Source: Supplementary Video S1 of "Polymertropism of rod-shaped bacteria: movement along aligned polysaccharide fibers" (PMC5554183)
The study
The authors spot drops of the rod-shaped, surface-motile bacterium Myxococcus xanthus on gels of agar in nutrient medium, either left uncompressed or squeezed by a piece of plastic tubing pushed between the gel and the dish wall. They ask how the physical state of the polysaccharide substrate affects how cells and colonies spread.

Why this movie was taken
It is an uncompressed control, to be compared with colonies on compressed gel. It shows one side edge of a colony; the colony is at the left and bare substrate at the right. The strain is not named for the movie, but the matching figure panel is wild type. Transmitted light on an inverted microscope, greyscale, no fluorescent marker, single panel. The paper calls groups of cells at the colony edge "flares". The time lapse covers the first 12 h of growth; images were captured once per minute, but the file has about 342 distinct frames (many repeated), so the interval between distinct frames is unsure. No printed clock. Field width 3.7 mm.

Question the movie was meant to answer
On uncompressed substrate, how do groups of cells at the colony edge move over time, in which directions, and for how long does each persist?

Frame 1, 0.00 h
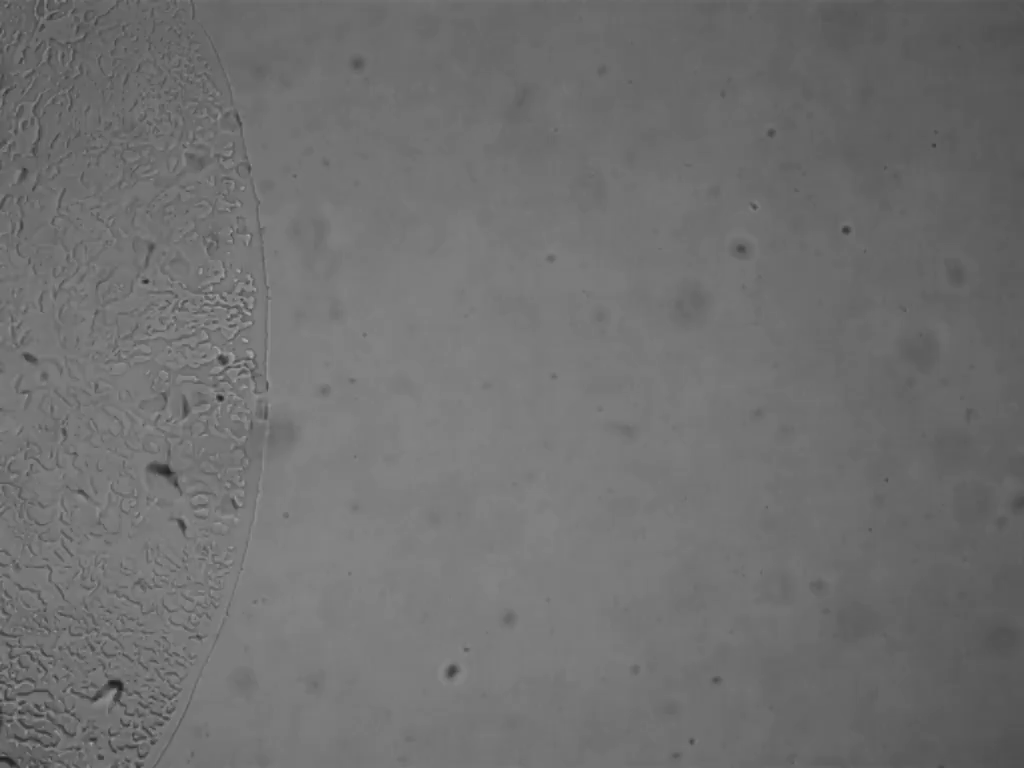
The system is a freshly spotted population of *Myxococcus xanthus*, flexible rods several micrometres long that cannot swim and must crawl to colonise a surface. From other work, they have two engines. Type IV pili extend from the leading pole, attach to neighbours or to exopolysaccharide and retract, pulling cells along in groups. Adhesion complexes coupled to internal motors drive gliding, also by single cells, over deposited slime. Cells reverse roughly every 10 min by swapping poles (PMC2230681), so net spread depends on how well neighbours align, stay together and suppress or balance reversals. Because rods also follow the grain of their substrate, squeezing the gel could steer them; this uncompressed control asks how edge groups move, and for how long, without that imposed cue.

At the start, the colony has not begun to expand. Its boundary is a smooth arc with no flares, probably the contact line left by the drying drop. Just behind it the cells and their wetting film form a narrow, even strip. Further in, along the mid-arc, this layer breaks into a mesh around small bright-rimmed patches, dark on the strip side and bright on the patch side like the edge of a cell layer against gel, so the patches are probably gaps or thin spots. The pattern probably reflects settling and drying rather than motility. The gel beyond holds no visible cell groups, though single rods would be hard to resolve at this scale.

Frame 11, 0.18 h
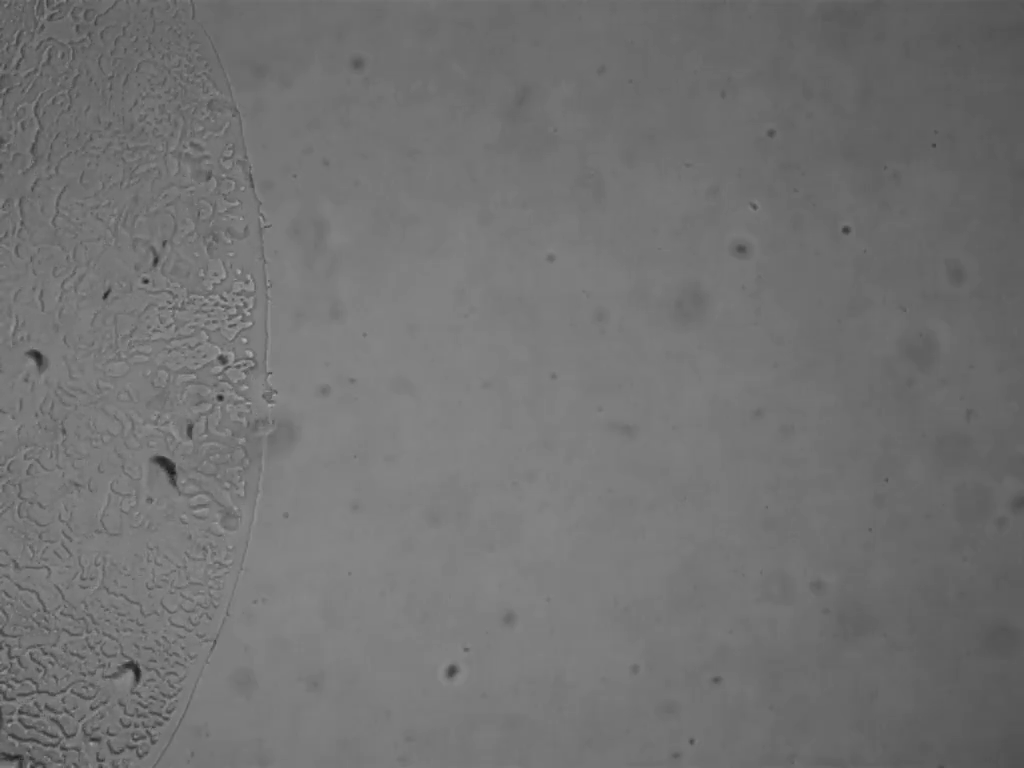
The first cells are starting to cross the old drop margin, and they do so as small groups at a few sites rather than as an advancing front. Near the middle of the arc, a cluster already lying in the even strip behind the margin gathers on it and then bulges a few tens of micrometres onto bare gel. A smaller projection appears further along, while the rest of the margin stays put. Such local breakouts fit pilus-driven group movement: cells probably need enough neighbours to pull against, and perhaps enough wetting fluid, to cross the edge. A local seep of fluid could also contribute.

Inside, most of the mesh barely changes, which supports its origin in deposition. A few dense, curved clumps shift, reshape, appear or fade, and one moves outward. Because the mesh around them stays in place, this is local motion. They may be cell rafts bending or lifting, but residual liquid could also move them.

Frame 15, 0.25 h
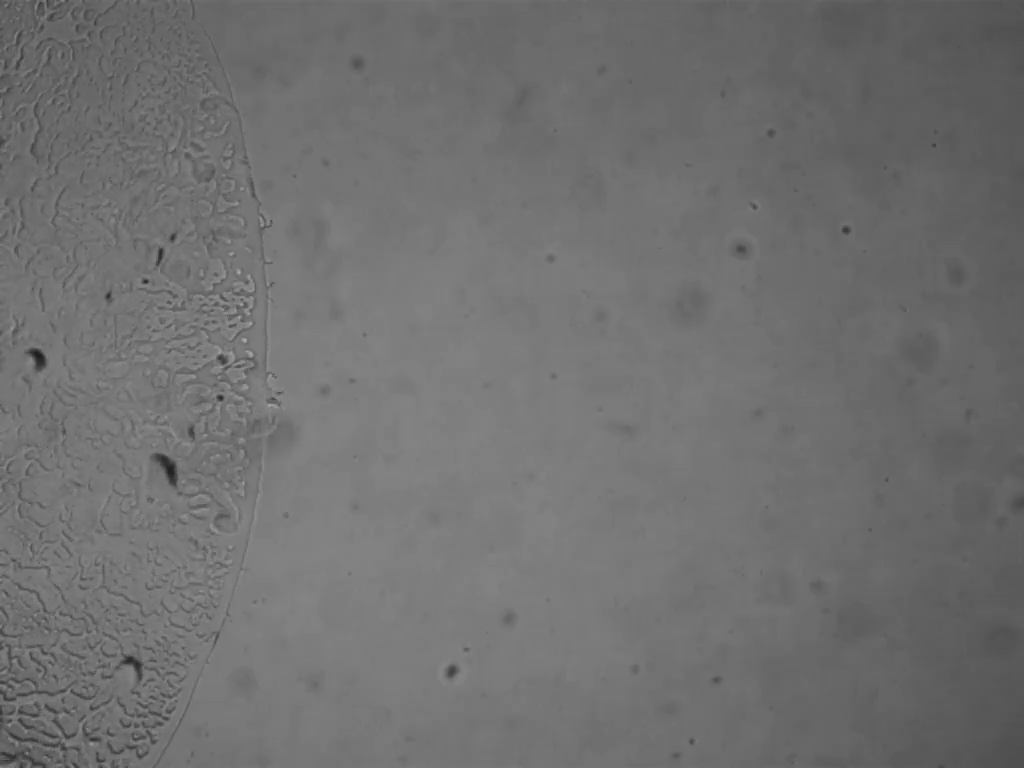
The cells are extending the breakouts they already had, and the margin still shows no general advance. The group at the middle of the arc pushes its tip roughly 20 µm further onto bare gel in about four minutes and becomes ragged, with short finger-like points. That is about 5 µm/min, close to the roughly 4 µm/min of single crawling cells (PMC2230681), so motility is a sufficient explanation, though seeping fluid could still help. The smaller projection further along the arc grows a little and looks forked, and tiny spurs show at other points on the margin. Groups are probably probing outward independently, each held together by pilus contacts, with no shared direction beyond away from the colony.

Inside, the mesh far from the edge has begun to loosen and redraw its strands in places, so deposition no longer explains all of its pattern: cells there are probably starting to crawl and regroup. The large dark, curved clumps largely hold their places, with only modest changes in shape.

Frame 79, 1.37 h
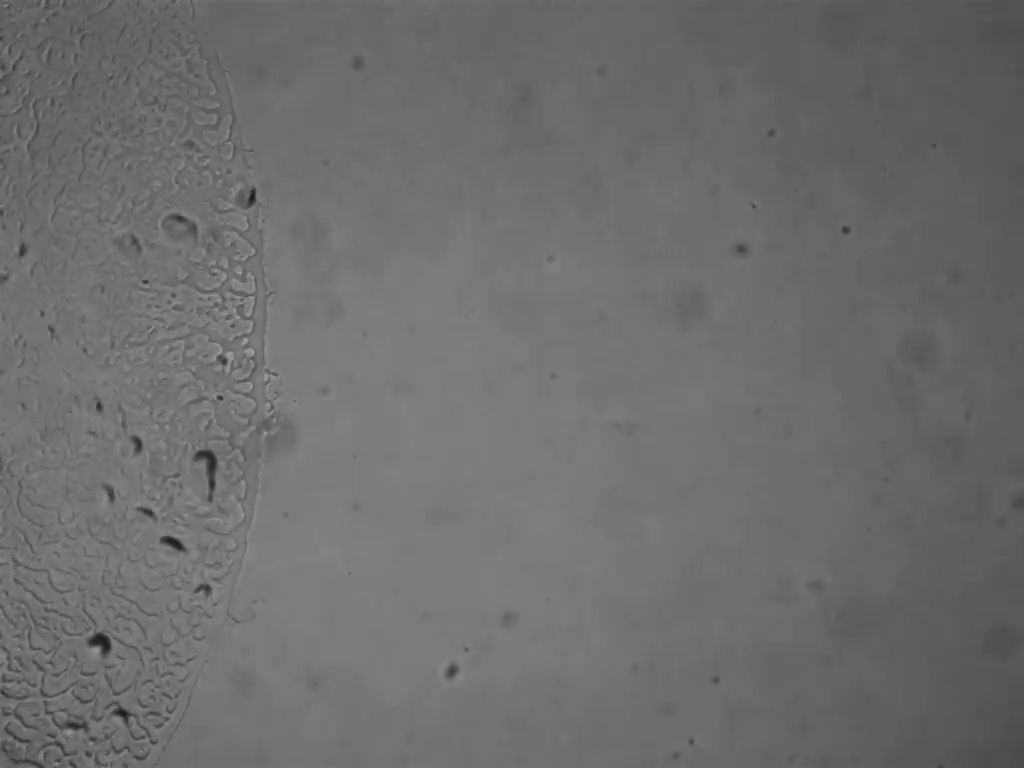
The first groups to cross the margin are not sustaining outward travel. The middle group reaches roughly 100-120 µm onto bare gel by about 0.6 h, then curls back and breaks into specks, leaving a ragged, looped patch near the margin. Lower on the arc, a thin stream emerges, bends into a hook and gains little afterward, while the forked upper projection shrinks. Cells probably follow one another's slime and stay tethered by pili, so a turning leader bends the whole group; reversals or too few followers could also stall it. The steady margin argues against general fluid spreading.

Behind the edge, the fine mesh coarsens: small bright-rimmed gaps merge into larger lobes facing the margin, with dark strands between them that join the even strip. Cells and their wetting film are probably drawing together into fewer, thicker strands. Dark, curved clumps multiply. The largest, near the mid-arc, fades by about 0.65 h, and several small clumps and a new large one soon appear around that site, while the hooked clump lower down persists and shifts. They are probably transient thick or lifted cell masses, though transmitted light cannot establish their height.

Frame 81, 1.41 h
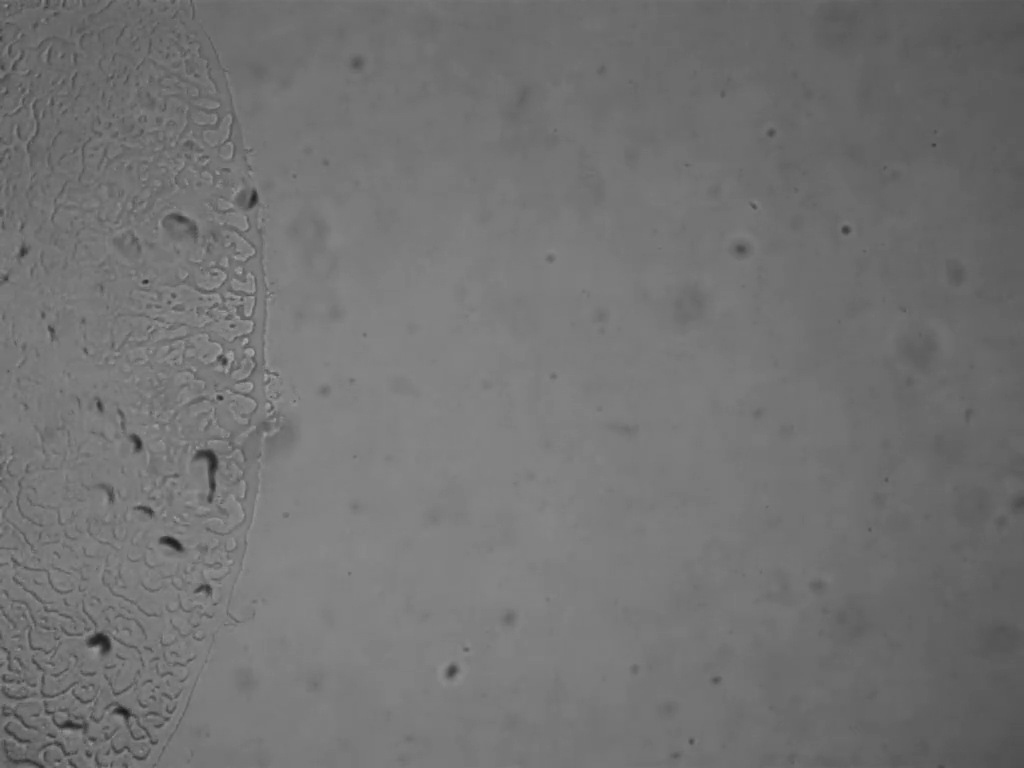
The edge groups make almost no net progress over these roughly two minutes. The middle group keeps its ragged outline beside the margin, and the lower stream still ends in a hook, its tip perhaps curling slightly tighter without gaining ground. This fits the stall described earlier. Cells within these groups may still be gliding and reversing, with their movements cancelling, but single rods cannot be resolved here, so a stationary outline does not mean stationary cells.

Behind the edge, the coarse mesh and the lobes facing the margin hold their form, so the cells' larger-scale reorganisation is slow compared with this interval. The dark clumps behave independently: one small curved clump well inside the colony fades, while the long hooked one near the margin and the compact one lower down persist. The whole field brightens, but that alone would not fade one clump selectively. Cells there are probably spreading out or settling back onto the gel, although a local change in fluid or focus is also possible.

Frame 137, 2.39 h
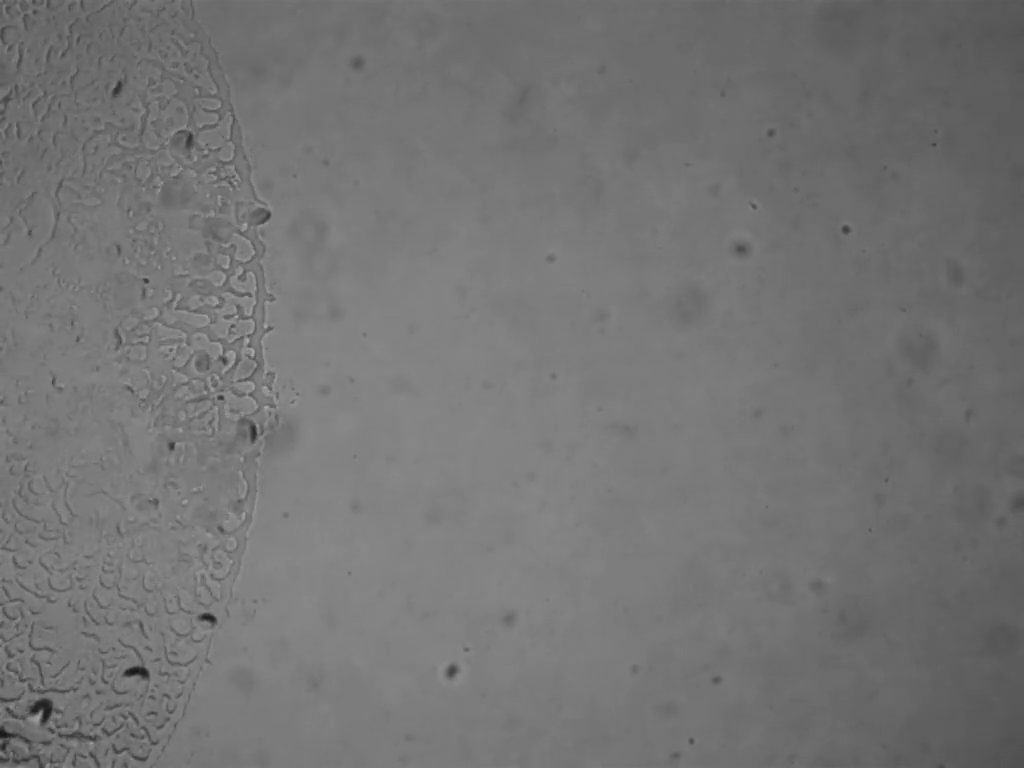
The first groups outside the margin are breaking up, while masses of cells inside keep travelling. The lower hooked stream fades by about 1.75 h, leaving faint traces, and the middle group thins to specks beside the margin. Their cells have probably dispersed or returned along their slime trails, too few to hold together. New spurs only tens of micrometres long appear near the middle of the arc, so probing continues without a lasting flare.

Inside, the large hooked clump shrinks away and another forms deeper in the colony and disperses. Two clumps behind the lower margin persist and creep along it in opposite directions, one about 110 µm and the other about 170 µm in an hour, or 2-3 µm/min. This favours coordinated crawling over a common fluid flow, without excluding local flow. A clump at the upper margin also shifts along the edge and bulges it slightly.

The central mesh smooths out while the lobes behind the mid-margin become bolder. Because those lobes look like gaps in a layer, cells and fluid are probably closing gaps in one place and drawing together into thicker strands around them in the other.

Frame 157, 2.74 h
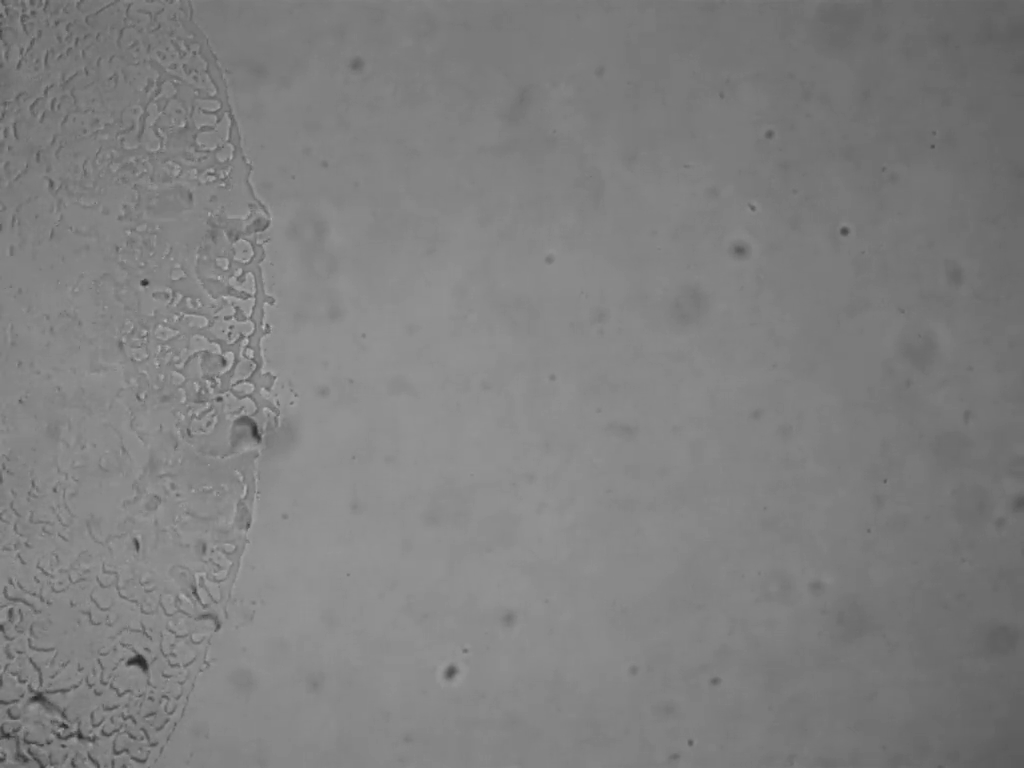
The colony is still reorganising inside its margin rather than exporting cells. Short spurs near the middle of the arc persist and thicken slightly, and the bulge higher up broadens into a low point, but no flare leaves in about 20 minutes.

The clumps that had been travelling now mostly stall and lose their compact form. The one on the lower margin fades to a faint hook almost in place, the next inward changes from a crescent to a wedge with little net movement, and the large one deeper in flattens into radiating streaks. A mid-margin clump opens into an arch, and a small new one appears inside. Cells are probably leaving these masses along several paths, so group travel is brief; settling or fluid loss could also lower their contrast.

Meanwhile the smooth zone widens into the mesh below it and behind the upper bulge, with a scalloped border beneath the arch-shaped clump. Cells or their wetting fluid are probably filling gaps between strands, making a more continuous layer.

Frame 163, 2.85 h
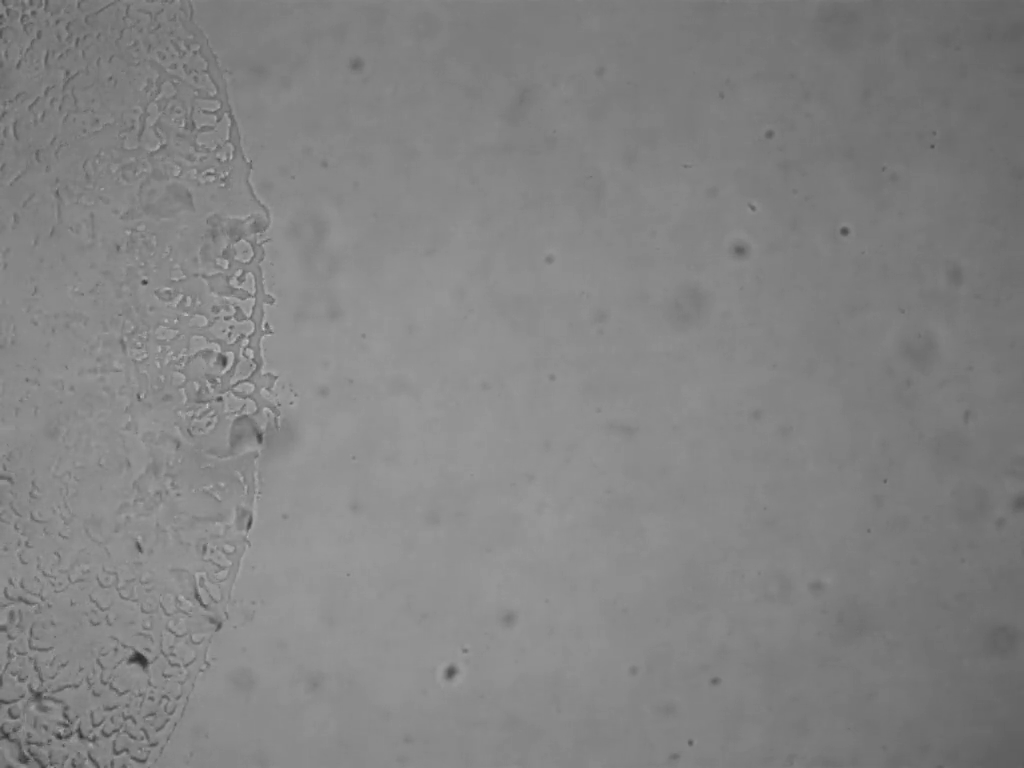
The cells keep redistributing inside the colony without launching a flare. Over about 6.5 minutes the mid-margin spurs stay nearly fixed, while internal masses change step by step. The arch-shaped clump thins and pales until its dark part is a small patch against the margin, and the radiating streaks deeper in keep fading. Cells are probably peeling off these thick masses into the surrounding layer, although draining fluid would look similar.

The hooked clump on the lower margin instead draws together into a compact point at the edge, shifting roughly 20-30 µm outward. This corrects the earlier reading that it was simply dispersing: its cells can regroup within minutes, probably through pilus contacts or reversals. It does not yet advance onto bare gel. The wedge further inward mainly reshapes in place.

The nearby mesh loses definition along the smooth zone's lower boundary, so the more continuous layer is still spreading. Group shape therefore changes faster than the colony's outer edge.

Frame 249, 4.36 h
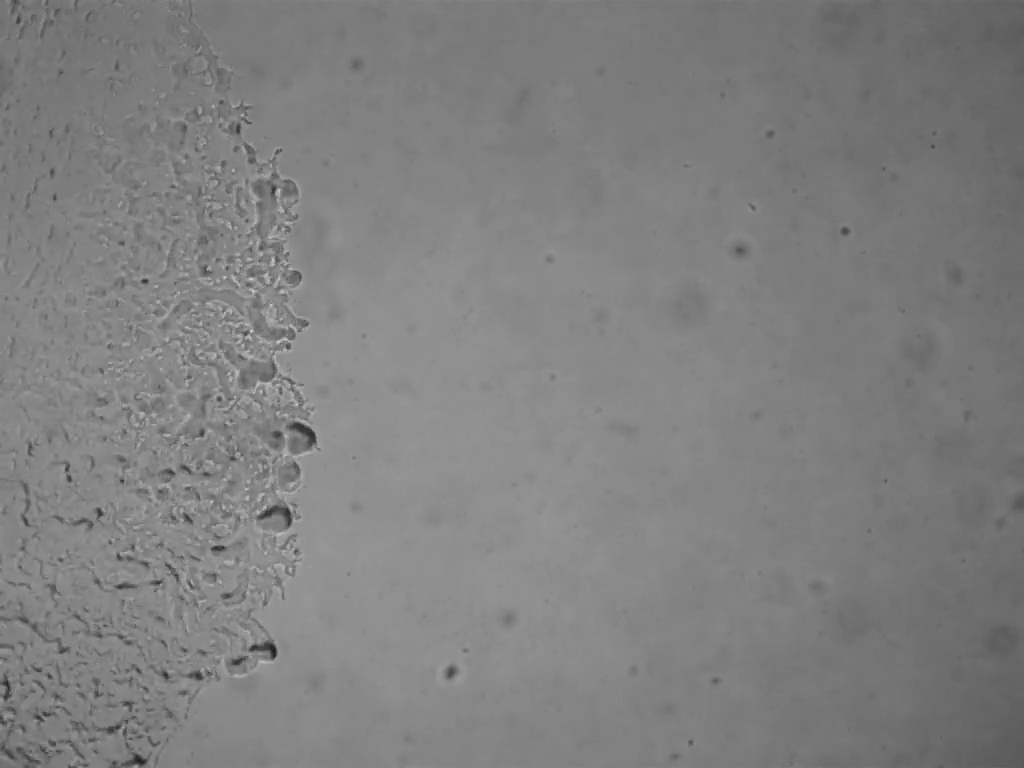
The colony has now begun real expansion: cells leave as several separate flares across the middle and lower arc. Over the first half hour or so the spurs multiply and the smooth margin frays. By about 3.85 h rounded heads with dark leading rims protrude, then swell and merge with ragged cell networks behind them, carrying the middle and lower-middle edge roughly 100-180 µm outward. The lowest flare arises where cells had gathered into a point and becomes two heads side by side. Its leading head travels at 3-4 µm/min, obliquely: outward, but almost as much along the margin. The upper and middle heads slow to 1 µm/min or less after 4.1 h. Several persist for at least 30 min, unlike the earlier streams. Below the lowest flare, the old margin still holds.

The rounded fronts suggest thick, cohesive groups, probably held by pili, exopolysaccharide and the surface tension of their wetting fluid. Rearward supply of cells may sustain them.

Inside, the lower mesh smooths, then dark winding ridges appear, probably cells bundling into streams; drying or wrinkling could look similar.

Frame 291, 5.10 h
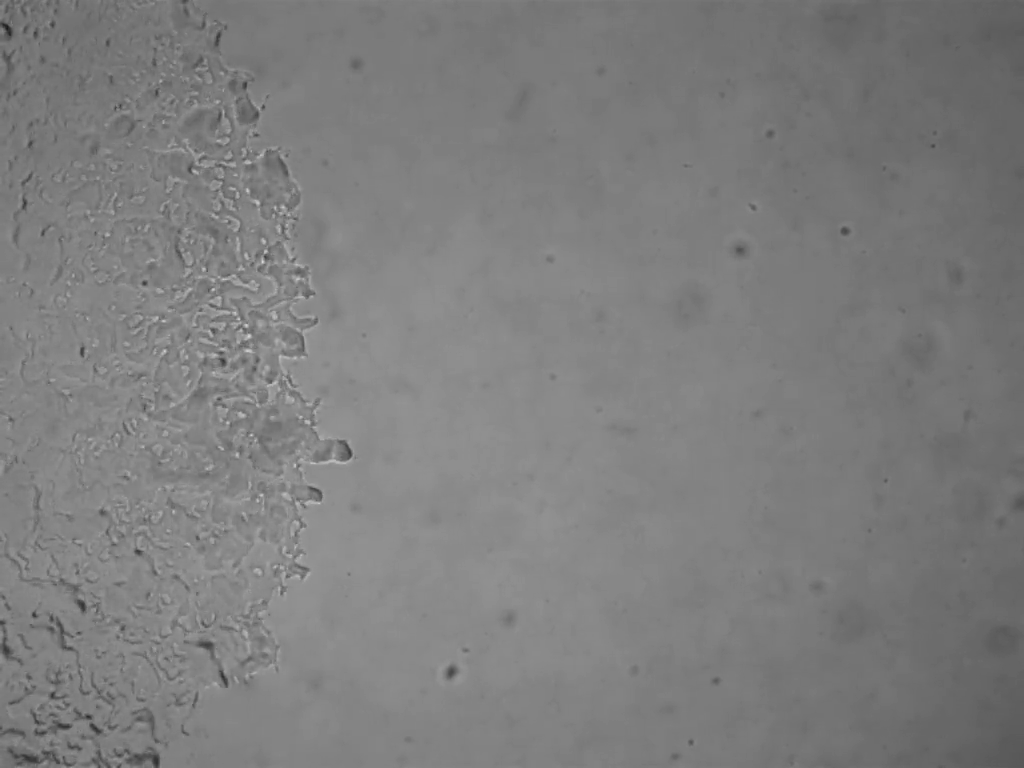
Expansion is narrowing from many broad heads to a few slender flares. The mid-arc head flattens into a pale patch by about 4.5 h, then sends out a pointed tip that becomes a blunt finger roughly 75 µm wide. Its tip gains about 120-130 µm in 44 min, nearly straight outward at close to 3 µm/min, so this group has kept its heading far better than the early hooked streams. A second group grows from the collapsed head just below: by about 4.65 h it is a narrow tongue pointing along the edge, and by 5 h its tip has turned outward and darkened into a small finger. A heading can therefore turn outward as well as away.

Most other heads stall: the one further below flattens within about 25 min, the upper one by about 4.9-5.1 h, and the lowest spreads into a ragged fan with little further advance. Their cells probably thin into a layer, whereas the finger keeps a thick, aligned tip, perhaps fed from the patch behind it; loss of fluid could also flatten heads.

Inside, dark masses thicken until about 4.7 h, then largely fade as the smoother layer spreads. That reversibility weakens the earlier suggestion of drying or wrinkling and favours transient cell piles.

